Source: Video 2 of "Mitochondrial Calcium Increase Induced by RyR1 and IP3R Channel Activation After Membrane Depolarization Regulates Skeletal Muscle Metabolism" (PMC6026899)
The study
The authors isolate single adult fibres from the flexor digitorum brevis foot muscle of C57BL6/J mice, depolarise the plasma membrane with high potassium or electrical pulses, and ask how calcium in the mitochondria and mitochondrial metabolism respond.

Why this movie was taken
It follows mitochondrial calcium over space and time in the subsarcolemmal region (just under the fibre surface) of a living fibre. The muscle was electroporated in vivo with a plasmid for CEPIA3mt, a low-affinity calcium sensor targeted to mitochondria (brighter when calcium rises), and fibres were isolated a week later. The matching figure uses 65 mM potassium as the stimulus; contraction was blocked with BTS. Confocal imaging, one small cropped panel, fluorescence in pseudo-colour (probably dark blue/purple low, yellow/white high; no colour key shown). No genetic knockdown or inhibitor is mentioned. The frame interval (1 s or 250 ms in the methods), time of stimulus, scale and fibre orientation are not given for this file.

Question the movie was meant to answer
Does the mitochondrial calcium signal change in this region during the recording, and if so, where, when and in what spatial pattern?

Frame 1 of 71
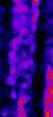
The mitochondria beneath the surface membrane of this adult fibre appear to be at or near a resting calcium level, although the stimulus time is not given, so I take this frame only as a provisional baseline. CEPIA3mt in their matrix gives a mostly low to moderate signal, arranged in elongated, partly connected strands and clumps with dark gaps between them. That fits the subsarcolemmal population, which packs under the membrane and around nuclei, unlike the paired rows between myofibrils deeper in the fibre. The dark spaces are probably cytoplasm, nuclei or mitochondria out of focus.

A few segments already shine brighter, notably one neighbouring cluster and short stretches of the strands. Because the sensor is read as intensity alone, these could hold more calcium, or simply more sensor or more densely packed mitochondria.

In skeletal muscle generally, depolarisation moves the voltage sensors (Cav1.1) in the T-tubules, which open RyR1 channels in the sarcoplasmic reticulum. Some of the released calcium enters mitochondria through the uniporter, driven by their membrane potential, and can stimulate matrix dehydrogenases and ATP production. With contraction blocked by BTS, the experiment asks whether depolarisation carries calcium into this population, and whether its mitochondria respond together or in sequence.

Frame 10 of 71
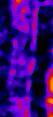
The mitochondria of the main subsarcolemmal strand have not yet taken up calcium as a group. CEPIA3mt stays low to moderate along most of it and is flat through the middle, and the spots that brighten in one frame fade or shift in the next, as expected from noise, small focus changes and resting fluctuation. The upper and lowest parts drift slightly upward, but this is hard to separate from the flicker.

The neighbouring cluster that was already brighter may be different. Its signal drifts upward, unevenly, and its brightest segments now exceed their starting level, although they are slightly below a peak reached just before. This could be a small local rise in matrix calcium, perhaps in mitochondria close to release sites or with more uniporter activity. Because the cluster lies at the edge of the view and shifts slightly, a change in how much of it is in focus could look the same.

A strong potassium depolarisation would be expected to recruit many mitochondria, so the main response has probably not begun, although the faint drift at the ends makes them a less certain baseline than the middle.

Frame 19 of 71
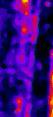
Mitochondria in the upper half of the main strand are probably beginning to take up calcium, although single frames flicker enough to hide it. CEPIA3mt at the upper end dims and re-brightens, yet climbs by about a third across the interval to the strand's highest level so far. The middle, which had been flat, gains about as much in proportion. A gain over this length that outlasts several frames fits a slow rise in matrix calcium better than noise.

The brightening runs along a thin line in the centre of the strand, between two older parallel rows that change little. These central mitochondria could be loading calcium ahead of their neighbours, or could be coming into the focal plane; outlines still shift, so both remain possible. Below mid-strand there is no clear gain, and small spots near the lower end light up in changing places.

The adjacent cluster still shines but is sliding out of view, so its earlier apparent rise can be neither confirmed nor followed. Its brightness from the start could reflect sensor content, mitochondrial packing or resting calcium.

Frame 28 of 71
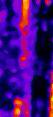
Mitochondria through the upper half of the main strand are probably accumulating calcium. CEPIA3mt at the upper end, which earlier peaked and fell back, now stays high through most of the interval, and the bright stretch lengthens unevenly from a short tip into a continuous segment. The middle gains as well, more weakly, led by a small group that keeps reappearing in the same place. Noise alone no longer explains a change this lasting.

The response is graded along the strand. Below mid-strand the signal hardly moves, while the lower spots dim and re-brighten around a slowly rising level. Faint mitochondria on the flank away from the edge cluster also begin to brighten near the upper end. The space facing the cluster stays dark, which argues against a field-wide change in detection; the cluster itself is leaving the view and is a poor control.

The advance could mean calcium reaching neighbours in turn, or mitochondria filling at different rates during depolarisation; a wave is not established. The parallel row on the cluster side fades as the centre brightens, so mitochondria moving through focus could contribute.

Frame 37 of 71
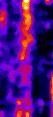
Calcium is now probably accumulating in mitochondria along much of the main strand, most strongly in its upper half. Those at the tip reach the highest CEPIA3mt signal so far and hold it, while the bright stretch below lengthens, retreats briefly, then becomes nearly continuous to mid-strand. That last extension is abrupt and still needs to persist.

The spread is patchy: a small mid-strand group was already brighter, ahead of the main stretch, and joined it only when the mitochondria between them brightened. Below mid-strand the signal is still low but averages about a quarter above the preceding interval, and the lower spots flicker around a slightly higher level. This suggests local differences in calcium supply or uniporter uptake, along with an overall downward progression. At either possible frame interval, the advance takes seconds, far slower than electrical excitation normally spreads in muscle. Gradual potassium arrival, slow matrix filling or mitochondrion-to-mitochondrion spread could explain it.

Mitochondria on the flank away from the edge cluster brighten too, so uptake is probably not confined to the strand. The space on the other side stays mostly dark, arguing against a field-wide brightness change, though local focus shifts remain possible.

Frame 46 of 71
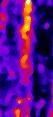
Mitochondria at the upper end of the main strand are holding their calcium load, while those below are probably still gaining. CEPIA3mt at the tip stays near the top of the display, and a bright stretch through about the upper quarter persists throughout, consistent with sustained uniporter uptake balancing calcium efflux there.

Farther down, the extension to mid-strand breaks up and re-forms from frame to frame, but its average stays about a quarter above the preceding interval, so the gain largely held. A small mid-strand group mostly remains brighter than the mitochondria around it, again suggesting patchy loading rather than a smooth front. Mitochondria below it rise by a similar fraction from a lower level. The lower spots flicker strongly, yet they too average somewhat higher than before, so uptake there is probably slow rather than absent. Mitochondria on the flank away from the edge cluster also keep brightening.

The cluster at the edge beside the lower strand dims as its bright part shifts out of view. Motion or focus probably explains this better than calcium loss.

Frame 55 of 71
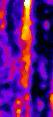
Mitochondria below the middle of the main strand are probably now the ones gaining calcium fastest for their starting level, so a clear load reaches about three-quarters of the visible strand. CEPIA3mt there had been rising slowly; a short segment brightens early in the interval, joins the mid-strand group soon after, and stays raised despite dimming and breaking up into separate spots. This persistence makes it more than flicker.

The tip remains highest, apart from a brief dip, and signal still falls off away from it, so the overall downward order strengthens. But the new segment lights while mitochondria above it are still dim, and the stretch between fills unevenly. That fits local loading at different rates, probably set by calcium supply and uniporter activity, better than a smooth relay between neighbours.

A dimmer gap still separates this stretch from the lower spots, though it too is brightening slowly. The spots peak together briefly and fall back to the raised level they already held. Only a changing sliver of the edge cluster remains in view, so its brief flare near the end says little about calcium.

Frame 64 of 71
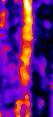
Mitochondria already recruited along the upper three-quarters of the main strand are probably still accumulating calcium, so this interval deepens the load more than it extends it. The tip stays near the top of the display, and the high CEPIA3mt signal now reaches farther below it. The mid-strand group brightens early and holds that level, making its gain more convincing than its earlier fluctuations. The segment below dims and fragments, then recovers, so its loading is less secure. A dimmer stretch still separates the upper and middle groups in most frames, consistent with uneven uniporter uptake, efflux or calcium supply.

Beyond the lower gap, mitochondria flicker around a level that has crept up over earlier intervals, and in the last frame they join into two bright branches, as they did briefly before. This looks like continued slow loading rather than a front newly arriving.

Mitochondria on the flank away from the edge cluster go on brightening, while the space on the other side stays mostly dark apart from a few faint spots. That contrast again argues against a field-wide brightness change. Since the display is nearly saturated at the tip, further rise there could be hidden.

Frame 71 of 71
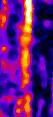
Mitochondria along nearly the whole visible strand now probably hold raised calcium, and the load is still deepest at the upper end. CEPIA3mt at the tip dips once, then ends with one of the longest near-saturated stretches of the recording. The lower branches stay bright through most of the interval, dim briefly and recover, ending at about twice their starting level.

The narrow gap above those branches remains dim beside its neighbours, perhaps because it holds few mitochondria or little sensor, but it too has about doubled. Mitochondria on the flank away from the edge cluster have also risen several-fold from a very low start, so the response is not confined to the strand; those on the other side remain faint.

Overall, the half-rise comes first at the upper end, then at mid-strand, then below it, over about 15 frames (roughly 4 or 15 s, depending on frame interval). The lower branches reach theirs with the middle, out of turn, so a single front does not describe the pattern. Gradual potassium arrival or uneven uniporter loading fits; a relay between mitochondria remains unproven. No lasting decline appears, so uptake still matches or exceeds efflux when recording ends. Focus shifts or matrix pH, which affects GFP-based CEPIA sensors (PMC7029041), could contribute.

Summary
Subsarcolemmal mitochondria lie under the fibre's surface membrane. In skeletal muscle generally, depolarisation makes Cav1.1 open RyR1, and mitochondria take up part of the released calcium through the uniporter. CEPIA3mt reports the matrix calcium. For about the first 10 frames (9 s at 1 s per frame, or 2.25 s at 250 ms) the main strand is close to baseline. Between frames 10 and 19 its upper half begins a slow rise that single-frame flicker partly hides. The upper quarter is half-way to its final level by frames 26–28 (about 26 or 6.5 s), the middle by about 36 (35 or 9 s), and the stretch below by 39–41 (about 39 or 10 s). The lower branches climb gradually from early on and are half-way by about frame 35, with the middle rather than last. At the end (70 or 17.5 s) the display level is about three to four times its start along the upper half, two to three times below, and not declining. Uptake therefore probably exceeds or balances efflux, although clipping at the tip would hide further gain. Mitochondria on the flank away from the edge cluster also brighten severalfold from about frame 19 onward, while those on the other side stay mostly faint.

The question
Yes, the signal changes, but the movie answers the question only partly. CEPIA3mt rises lastingly along the main strand, earliest at the upper end and later farther down, so the order is wave-like through most of its length. It is not one clean front: a mid-strand group brightens ahead of its surroundings, the lower branches rise out of turn, and the dim gap above them is slowest. Each part fills gradually over tens of frames, much longer than the delay between neighbouring parts. The space facing the edge cluster stays dark, which argues against a field-wide brightness change. However, the strand shifts sideways by nearly half its final width and the edge cluster slides out of view, so motion or focus may contribute. Without stimulus time or frame interval, neither latency nor speed is known, and the movie alone cannot attribute the rise to depolarisation.

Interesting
1. Ordered recruitment: half-rise moves from the upper end to below mid-strand in about 15 frames (4 or 15 s), while the lower branches break the order. This could reflect potassium arriving gradually, different uniporter rates, or spread between mitochondria. I am moderately sure of the order in the upper part, unsure of the cause. Image cytosolic calcium simultaneously, reverse the perfusion direction, and inhibit the uniporter.

2. Unequal neighbours: the strand and the mitochondria on one flank gain strongly, while those on the other flank barely change. The edge cluster is bright from the start, but it leaves the view, so its response is unknown. Distance from release sites, uniporter content or sensor level could differ, and some flank mitochondria may have drifted into view. The contrast is clear, but its meaning is uncertain. Use a ratiometric sensor with a reference mitochondrial marker, and map RyR1.

3. Apparent narrowing: the broad, two-rowed network of frame 1 becomes a compact strand by frame 37. Mostly a central line brightens between the older rows and outshines them, while the row on the cluster side fades. Total signal across the whole width still nearly doubles, so this is not only redistribution. The fine pattern changes more than in most comparable areas of the companion calcium recording of a subsarcolemmal slice, so residual movement or refocusing probably adds to it; mitochondrial rearrangement is possible. Confidence is low. Take fast z-stacks with a calcium-insensitive matrix marker and unstimulated controls.

